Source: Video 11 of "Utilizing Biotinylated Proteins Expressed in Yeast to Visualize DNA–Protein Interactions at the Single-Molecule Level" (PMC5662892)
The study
The authors biotinylate Avi-tagged proteins in budding yeast with the ligase BirA, purify them, label them with streptavidin-coated quantum dots (Qdot705), and image them with DNA by TIRF microscopy in a flow cell.

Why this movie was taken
It tests labelled origin recognition complex (ORC) on DNA carrying yeast replication origins. No cells are filmed. The substrate is probably λ-ARS1-ARS609 (50,055 bp lambda DNA with inserted ARS1 and ARS609), tethered to the coverslip by its left lambda end only; the text also cites S11 for the inverted, right-end-tethered DNA, so this is not fully certain. ORC-Qdot705 (0.5 nM, with ATP) was pumped in and excess flushed out before imaging at 100 µl/min flow, left to right in the paper's scheme. Single merged panel: green, DNA stained with SYTOX Orange; red, Qdot705. Some Qdots may stick to the coverslip. Exposure 100 ms, stated interval 100 ms; no clock printed. Scale bar 10 µm.

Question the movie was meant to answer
Where is the ORC-Qdot signal relative to the stretched DNA molecules, and how does it behave over time?

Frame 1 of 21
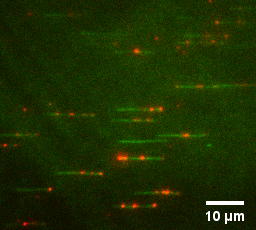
Budding yeast ORC, a six-subunit ATPase, marks replication origins by binding the ARS consensus sequence when it has ATP. In cells it then recruits Cdc6 and Cdt1 to load the Mcm2-7 helicase. Here it is reduced to purified, Qdot-tagged ORC on 50 kb lambda DNA, probably carrying ARS1 and ARS609. Each DNA is held at one end and drawn out by flow, so distance from the tether reads out approximate sequence position. The experiment asks where ORC sits and whether it stays, slides or falls off once free protein is gone.

ORC is already bound: most SYTOX-stained molecules carry one to several Qdot spots despite the earlier flush. Many DNAs span about 12 µm, below the roughly 17 µm contour length of relaxed 50 kb DNA, so they are extended but not taut. ORC often lies mid-molecule and toward the presumed free, downstream end, but one DNA has a bright cluster at its upstream end and another has almost no ORC. More spots than two origins on some molecules would suggest nonspecific or AT-rich binding too; other work shows ORC does both. Spots without visible DNA may be Qdots on glass. One frame cannot show stability.

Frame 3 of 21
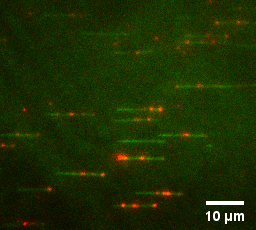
ORC stays on the DNA through these 0.2 s, and nearly all its movement is that of the polymer beneath it. On one lower-left molecule, ORC at the downstream end shifts about 0.5 µm further out while the two complexes nearer the middle shift roughly half as far. That gradient fits a singly tethered chain, whose thermal fluctuations grow toward the free end. At the far left, two ORC spots recoil upstream together in the last frame, the inner by about 0.5 µm and the outer by about 0.7 µm from where they began. Their order is kept and their spacing closes only slightly, as expected if the DNA shortens rather than both complexes sliding.

The clearest change is on an upper DNA: its bright mid-molecule ORC signal holds for two frames, then drops by about 80% to a faint spot at nearly the same place. Quantum dots blink, so one or more dots there have probably gone dark. The DNA under the spot dims too, though far less, so the segment may also have risen partly out of the evanescent field. Loss of some ORC from a cluster is possible, and recovery of the signal would argue against it. The nearly bare DNA gains no ORC, consistent with little free protein after the flush.

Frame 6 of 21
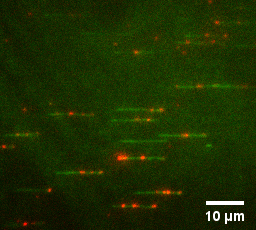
ORC remains seated over these 0.3 s while the DNA recoils and re-extends under it. On the lower-left molecule the end-bound ORC is smeared and drawn in by about 1.1 µm in one frame, thrown out by about 1.3 µm in the next, then drawn in by about 0.7 µm. The next complex inward moves only about 0.3-0.5 µm each time and the one nearest the middle 0.3-0.4 µm. The end-bound ORC also swings sideways by about 0.6 µm and the mid-molecule ORC by about half that, as a chain pivoting from its tether would do. Order is kept, and the gap behind the tip opens and closes between about 2.0 and 2.8 µm. So the slack distal segment stretches most, and no independent sliding is evident.

The flicker looks more like an optical change than protein exchange. On the upper DNA where the mid-molecule signal had dropped, it brightens, dims and brightens again at nearly the same site within consecutive frames; rebinding there so soon after the flush is unlikely. Blinking, or the segment moving up and down near the glass, would both do this. At the upper right, the downstream ORC spot fades sharply in the last frame while its upstream neighbour persists; blinking probably explains this too, though loss cannot yet be excluded. The bare DNA still acquires no ORC.

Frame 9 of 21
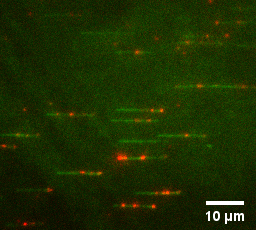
ORC still holds its places over these 0.3 s, and the clearest new evidence concerns the upper-right DNA. Its downstream ORC signal, which had faded, is bright again at the same position in the next frame, so blinking now looks more likely than the dissociation I left open. On a nearby molecule, a downstream ORC spot persists for two more frames and then vanishes; one dark frame cannot separate blinking from release.

The free ends keep fluctuating. On the DNA with the bright upstream cluster, the faint ORC at the tip moves out by about 0.7 µm, back and out again, while the cluster and mid-molecule ORC hardly shift. On a neighbouring DNA, the end-bound ORC smears diagonally for one frame and then becomes compact again, probably because the chain end moved during the exposure. Such reversible motion, greatest at the tips, points to DNA carrying stationary ORC rather than ORC sliding. The bare DNA still recruits none.

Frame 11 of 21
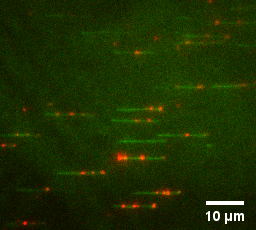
ORC stays attached while the DNA stretches and swings beneath it. On the lower-left molecule, the end-bound ORC moves about 0.8 µm downstream, the next spot inward roughly 0.4 µm, and the one nearest the middle barely moves. Graded spacing like this, with order kept, fits a stretching chain better than independent sliding. On another lower-left DNA the end-bound ORC does the opposite, recoiling by about 0.9 µm in the last frame, so the tips are not responding to a shared change in flow. The upper-right ORC spot that had just vanished stays dark.

The long upper-right DNA now shows a clear gap, with ORC kept on both sides. Its span of about 20 µm exceeds one relaxed 50 kb molecule. The DNA beyond the gap begins sharply where its bright end has lain before, as a tether would. So these are probably two DNAs in line, the upstream one's free end having lifted out of the evanescent field or drawn back. The bare DNA fades along its length and then shows again over its earlier 12-13 µm, probably because its distal part dipped back toward the glass; it still gains no ORC.

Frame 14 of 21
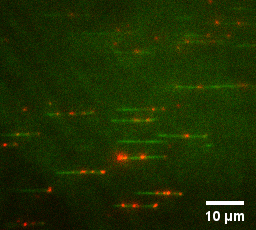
ORC keeps its order along each DNA over these 0.3 s, while the flexible tethers beneath it relax and re-extend. The end-bound ORC on the lower-left DNA that had just recoiled moves back out by about 0.8 µm in one frame, then settles slightly inward, so that recoil was a reversible chain fluctuation. On an upper central DNA, two distal ORC spots work outward together by about 0.5 and 0.7 µm, with their spacing almost kept, which fits carriage by DNA. Both dim as they go, and the distal DNA under them dims too while its proximal part does not. Blinking of separate dots would not do that. The chain's outer part has probably risen from the glass, leaving the evanescent field while faster flow above the surface stretches it further.

On the molecule whose downstream ORC had gone dark, the spot returns at the same place in the middle frame and is dimmer in the last, as a blinking dot would be. The gap in the long upper-right DNA stays open for another frame, narrows, and is filled by the last, probably as the upstream DNA's free end returns to its neighbour's tether. The bare DNA still gains no ORC.

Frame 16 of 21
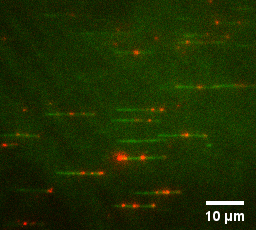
ORC stays bound as the chains beneath it stretch and relax. On the lower-right DNA, the tip-bound ORC moves out by roughly 0.5 µm and then recoils by about 1 µm, ending inside its starting place. The three complexes closer to the tether follow out and back by only about 0.2-0.6 µm, least for the one nearest the tether, and keep their order. This out-and-back stretch, graded along one molecule, would be hard to produce by independent sliding. A faint extra spot resolves just behind the tip at full extension, then blurs with it. It had been discernible before when this chain was extended, so stretching probably separates two complexes already there rather than revealing new ORC binding.

On the upper central DNA, the distal pair drifts back, the outer by about 0.4 µm and the inner less, and its ORC and the DNA beneath both regain brightness. That reverses the earlier shared dimming, so it was not loss of ORC but probably the chain settling back toward the glass. The upper DNA's mid-molecule ORC also brightens nearly in place while its DNA changes little, as a blinking dot would. The bare DNA's distal part bends toward its neighbour but still gains no ORC.

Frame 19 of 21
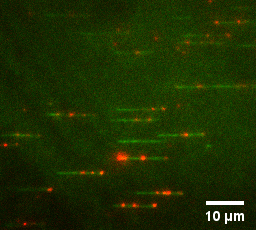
ORC holds its sites while the DNA beneath it stretches. On the DNA with the bright upstream cluster, the tip ORC draws in by about 0.8 µm, then moves out by roughly 1.1 µm over two frames, yet the mid-molecule complex moves only about 0.2 µm. On the upper central DNA, both distal complexes move out together in the last frame, the inner by about 0.6 µm and the outer by about 1 µm. Their spacing widens by about 0.5 µm, so the DNA between them lengthens too; tension falls to zero at the free end, which leaves this distal segment slackest and most able to stretch. As it extends, both complexes and the DNA under them dim to less than half. This repeats the earlier link between extension and dimming, as expected if the chain's end rises into faster flow and out of the evanescent field.

The gap in the long upper-right DNA reopens for a frame with ORC kept on both sides, again as if the upstream DNA's free end lifted or withdrew. The upper DNA's mid-molecule ORC dims but stays visible, and its DNA dims as well, so chain height probably contributes along with blinking. The downstream spot on a top-right molecule brightens in place. The bare DNA's distal part sways but gains no ORC, so there is still no sign of rebinding.

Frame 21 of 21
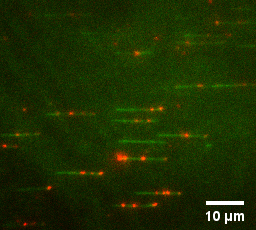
ORC ends the roughly 2 s record still distributed along the same DNAs, carried by chains that keep fluctuating. On the DNA just downstream of the bare molecule, the tip ORC moves out by about 0.9 µm, then eases back and swings sideways by about 0.6 µm, while its mid-molecule ORC shifts less than about 0.3 µm. The upper central DNA recoils, drawing its outer ORC in by about 0.9 µm and the inner by about 0.4 µm. Both complexes and the DNA under them brighten as they return, so their dimness had been the chain's position and not lost ORC. The junction in the long upper-right DNA stays faint but shows no clear new gap.

The upper DNA's mid-molecule ORC brightens again in place, but so does its DNA, so movement back toward the glass explains this at least as well as blinking. The top-right downstream spot fades, by blinking, height or release. The bare DNA never gains ORC.

No sliding is evident: mid-molecule complexes end within about 0.2 µm of where they began. That is a limited test. Other work on yeast ORC finds a fast population diffusing at about 1 kbp²/s and a nearly static one (PMC7998030). At this extension the fast one would wander roughly 0.5 µm in 2 s, and the slow one too little to see. The record is also too short for a binding lifetime, and these positions alone do not prove origin specificity.

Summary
In cells, yeast ORC marks origins and recruits the helicase-loading machinery. Here purified Qdot-labelled ORC was already bound to singly tethered DNA at 0 s, and it stayed distributed along largely the same molecules until 2.0 s. Flow drag extends each chain, with tension falling toward the free end. ORC therefore behaves as a bead fixed to a fluctuating polymer: tip-bound complexes moved by up to about 1.3 µm between frames, while mid-molecule complexes usually moved by 0.4 µm or less. The recoil and re-extension of a lower-left DNA at 0.3-0.4 s, and of the lower-right DNA at 1.4-1.5 s, show this gradient, with spot order kept. On the upper central DNA, both distal ORC spots and the DNA under them dimmed together whenever they moved out (1.3, 1.8 and 1.9 s) and recovered as they drew back. The free end probably rises from the glass into faster flow, so much of that brightness change is chain height. On the upper DNA the mid-molecule signal dropped at 0.2 s, partly recovered and kept varying nearly in place; blinking and height probably both contribute, and exchange is not needed. One DNA gained no ORC. A gap in the long upper-right DNA was clear at 1.0-1.1 s and again at 1.7 s, probably where two molecules lie in line.

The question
The movie answers this partly. ORC-Qdot signals lie on most visible DNAs, often one to four resolved spots, commonly near mid-length, about three-quarters along, and at or near the free end. A bright cluster near one tether and one bare DNA are exceptions; spots without visible DNA stay motionless, as Qdots on glass would. Over time ORC moves with the DNA and shows no evident sliding, mid-molecule complexes ending within about 0.2 µm of their start. Its brightness changes by blinking (one spot dark at 0.8 s, back at 1.2 s) and by motion of the chain. A few fading spots could be release. Two seconds cannot give a binding lifetime or exclude slow diffusion; elsewhere single yeast ORC on DNA typically lasted 5-20 s (PMC7998030). Without mapped ARS positions or an origin-free control the movie cannot establish origin specificity.

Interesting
1. ORC recurs at about 0.5, 0.77 and 0.96 of the length on several DNAs. In a companion movie, probably of the oppositely tethered DNA, the mid-length class remains, but 0.77 is rare and spots at 0.2-0.35 and near the tether are common. That is what sequence-set sites would do on reversal, whether these are inserted origins or AT-rich lambda sequence. I am fairly confident of the pattern but not of its cause. Mapping many molecules of known orientation, mutating the ARS elements and blocking the free end would separate these.

2. One DNA carries a very bright signal near its tether that persists throughout. It resolves into two spots about 1.3 µm apart that hardly move, as dots on the glass or on DNA close to a tether both would. It could be several ORCs, a Qdot aggregate, or dots on nearby glass. The brightness is certain, the stoichiometry unknown. Stopping or reversing flow would show whether it moves with the DNA; two-colour Qdots or photobleachable dyes would help count complexes.

3. One DNA stays bare beside neighbours with several complexes. Chance may be enough: with nearly three resolved spots per DNA on average, about 6% of molecules would be bare, so one among nine is unsurprising. Cooperative loading, unlabelled ORC or a DNA lacking the origins remain possible. Confidence is low from one molecule. Comparing spot counts per DNA with a Poisson distribution across ORC concentrations, with labelling efficiency measured, would test it.

